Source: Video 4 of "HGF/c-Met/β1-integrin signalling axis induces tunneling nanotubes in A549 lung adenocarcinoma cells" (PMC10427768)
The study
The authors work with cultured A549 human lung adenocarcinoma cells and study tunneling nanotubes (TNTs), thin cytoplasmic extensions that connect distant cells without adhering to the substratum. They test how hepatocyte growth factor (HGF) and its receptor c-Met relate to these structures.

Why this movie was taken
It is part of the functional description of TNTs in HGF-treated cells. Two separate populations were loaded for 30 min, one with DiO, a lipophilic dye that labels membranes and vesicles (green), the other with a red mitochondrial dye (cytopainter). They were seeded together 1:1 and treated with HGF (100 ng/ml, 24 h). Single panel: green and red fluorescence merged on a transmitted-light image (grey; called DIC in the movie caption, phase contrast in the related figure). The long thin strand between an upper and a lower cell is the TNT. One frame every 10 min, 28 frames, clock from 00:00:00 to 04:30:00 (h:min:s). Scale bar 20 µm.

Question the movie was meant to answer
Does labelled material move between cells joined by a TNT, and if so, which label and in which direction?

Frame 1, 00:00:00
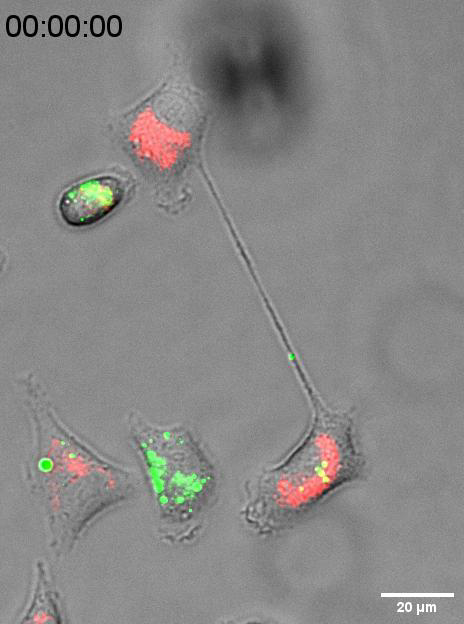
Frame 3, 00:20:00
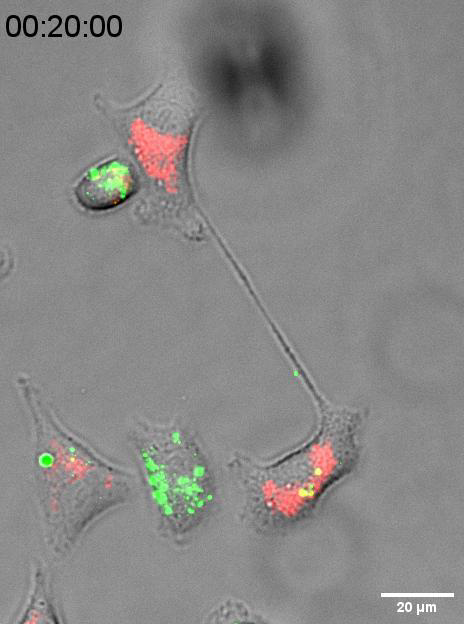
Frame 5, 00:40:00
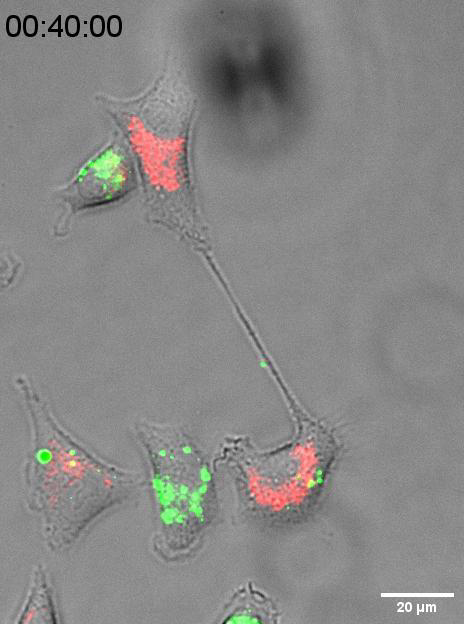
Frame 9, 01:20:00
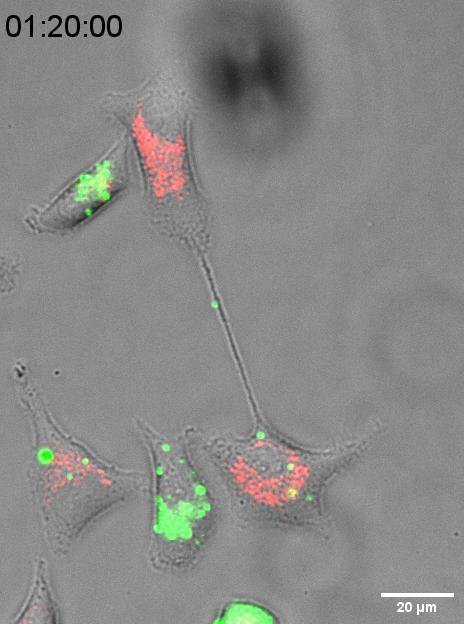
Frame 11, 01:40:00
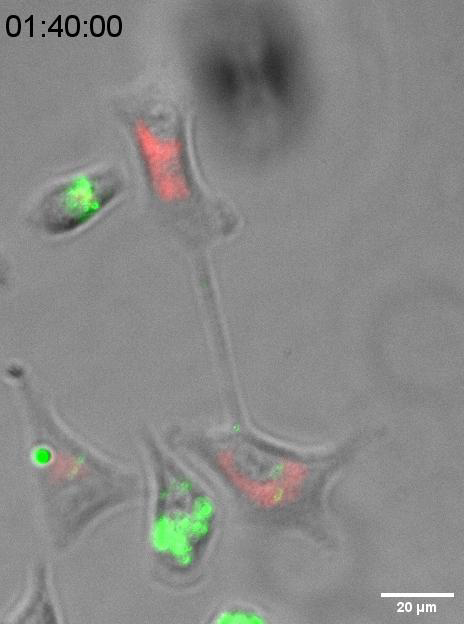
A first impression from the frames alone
The TNT seems to work as a conveyor: tube wall and DiO cargo move together from the lower to the upper cell. Seen: from about 00:30 to 01:40 the punctum recedes from the lower cell and nears the upper cell at about 0.5 µm/min. The bridge shortens by much less than the punctum travels. Until about 01:00 a paler stretch about 20 µm ahead keeps pace with it. Inference: the upper cell takes in tube while the lower cell supplies it, so cargo could be delivered without running along a track. Motor transport along a static tube would not be expected to carry a contrast feature of the tube at the same speed. Cargo direction would then reflect which cell reels in, not which cell is the donor. The tube contrast is partly focus-dependent and only one punctum is available.

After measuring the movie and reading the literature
A nanotube stretch and its cargo move together
In one bridge between two lung cancer cells, a dye-labelled spot and a pale stretch of the bridge about 20 µm ahead of it kept their spacing while moving toward the upper cell, which suggests, but does not prove, that part of the bridge was moving rather than the spot running along a fixed track.

No direct test of wall movement is possible here: there is no membrane or actin mark, and frames are 10 min apart. What follows concerns one nanotube, one spot and one pale stretch.

The paper reads this movie as a DiO vesicle travelling from a lower to an upper cell. The first reader proposed that the tube itself moves and carries the spot.

The spot's movement is real. Between frames 4 and 10 it goes from 11.4 to 37.4 µm from the lower junction and from 37.6 to 10.2 µm from the upper, while the bridge stays 47-49 µm long. A pale stretch ahead of it keeps a spacing of 18.8-21.7 µm in all six frames where it can be measured. Tube well ahead of the spot shifts with it in frames 4-7 and matches poorly at zero shift. The first reader missed that both features first move toward the lower cell, in frames 1-3, and then reverse.

Much speaks against certainty. In frames 1-3 the pale part stays near mid-tube, so focus or tilt could explain that half; in frames 4-6 it runs from 0.62 to 0.87 of a near-constant length, which is harder to explain so. Fine texture does not lock, broad correlation is weak after frame 7, the halo measure conflicts in two of six intervals, and the pale stretch moves about a quarter more than the spot. Contents flowing inside a still wall would look much the same. A second spot at the lower junction is not drawn in.

None of the three other tubes examined repeats the one-way slide. In Video 2, tracked features move in a graded way, left ones left and right ones right, from -0.39 to about +0.7 µm/min. That suits a deforming tube, and the right cell retreats meanwhile, so stretching accounts for part of the movement there. Videos 1 and 5 cannot test the idea.

In the passages read, the paper has no tube-motion analysis, and Figure 3C skips the early reverse movement. The nearest paper opened shows viruses riding retrograde actin flow on filopodia; pulled nanotubes also show such flow. What is left as new is a single unmarked case in a two-ended bridge.

Seen: spot and pale stretch move together relative to both cells. Inferred, at about 55%: tube material slides with its cargo. Untested: reeling by the upper cell, supply by the lower cell, and actin flow as motor. Bleached marks on membrane and actin, imaged every few seconds, would decide.

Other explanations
1. Contents move within a static wall: bulk flow or a cytoplasmic swelling travelling with the vesicle (about 25%). For: transmitted-light contrast reports contents as well as wall; the non-rigid slope fits flow. Against: two features about 20 µm apart must share speed and direction. Not excluded.

2. Focus or tilt artefact (about 12%). For: in frames 1-3 the gap sits at fraction 0.49, 0.46, 0.52 of tube length, and focus drifts slowly. Against: in frames 4-6 it runs 0.62, 0.73, 0.87 at near-constant length while the general focus measure is 32.1, 30.2, 29.3. Slow focal drift along an inclined tube is not fully excluded.

3. Independent motor transport with coincidence (about 8%). For: one punctum, 10-min spacing. Against: shared path over 5 intervals.

4. Passive movement driven by cell migration overlaps the best explanation: the lower junction swings about 19 µm and the upper lamella advances over the tube in frames 1-4. It could be the driving force.

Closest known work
Nearest opened: PMC2518865. HPV particles ride retrograde actin flow on filopodia and retraction fibres 'on a transport belt', about 2.2 µm/min, matched to photoactivated actin. Same: cargo dragged with a moving structure toward one cell. Differs: one-ended protrusions, external virus, faster, with drug and actin tests.

PMC10711657 (opened passages): in tweezer-pulled nanotubes retrograde flow displaces a bead toward the cell body. Differs: one-ended, no cargo between two cells.

PMC13237313 (review, opened passages): no conveyor account in the words searched.

PMC13410376 (opened passages): amoeba TNTs; cites Önfelt 2006 on 'surfing of bacteria' along macrophage nanotubes, by title the nearest TNT precedent; not found in the searches and not read.

PMC6334941 (search opening only): theory of particles in membrane tethers.

Left as new: one case, without a wall marker, of a two-ended bridge in which a tube contrast feature and a punctum keep their spacing while moving relative to both cells.

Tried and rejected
Fine-texture correlation: no reliable shared shift. Broad correlation after frame 7: weak or conflicting. A first gap finder picked a second pale stretch near the upper cell in frames 1-2; it was replaced by the first pale run from the lower end, with the search starting 18 µm from it, a choice made after seeing the profile. Several automatic V2 tracks hopped between features or onto substrate specks; only those matching the kymograph are used, and two seeds merged onto the fastest track. V1: a bead train moves up but the wall is featureless. V5: cells converge and the second strand has a free bulbous tip.

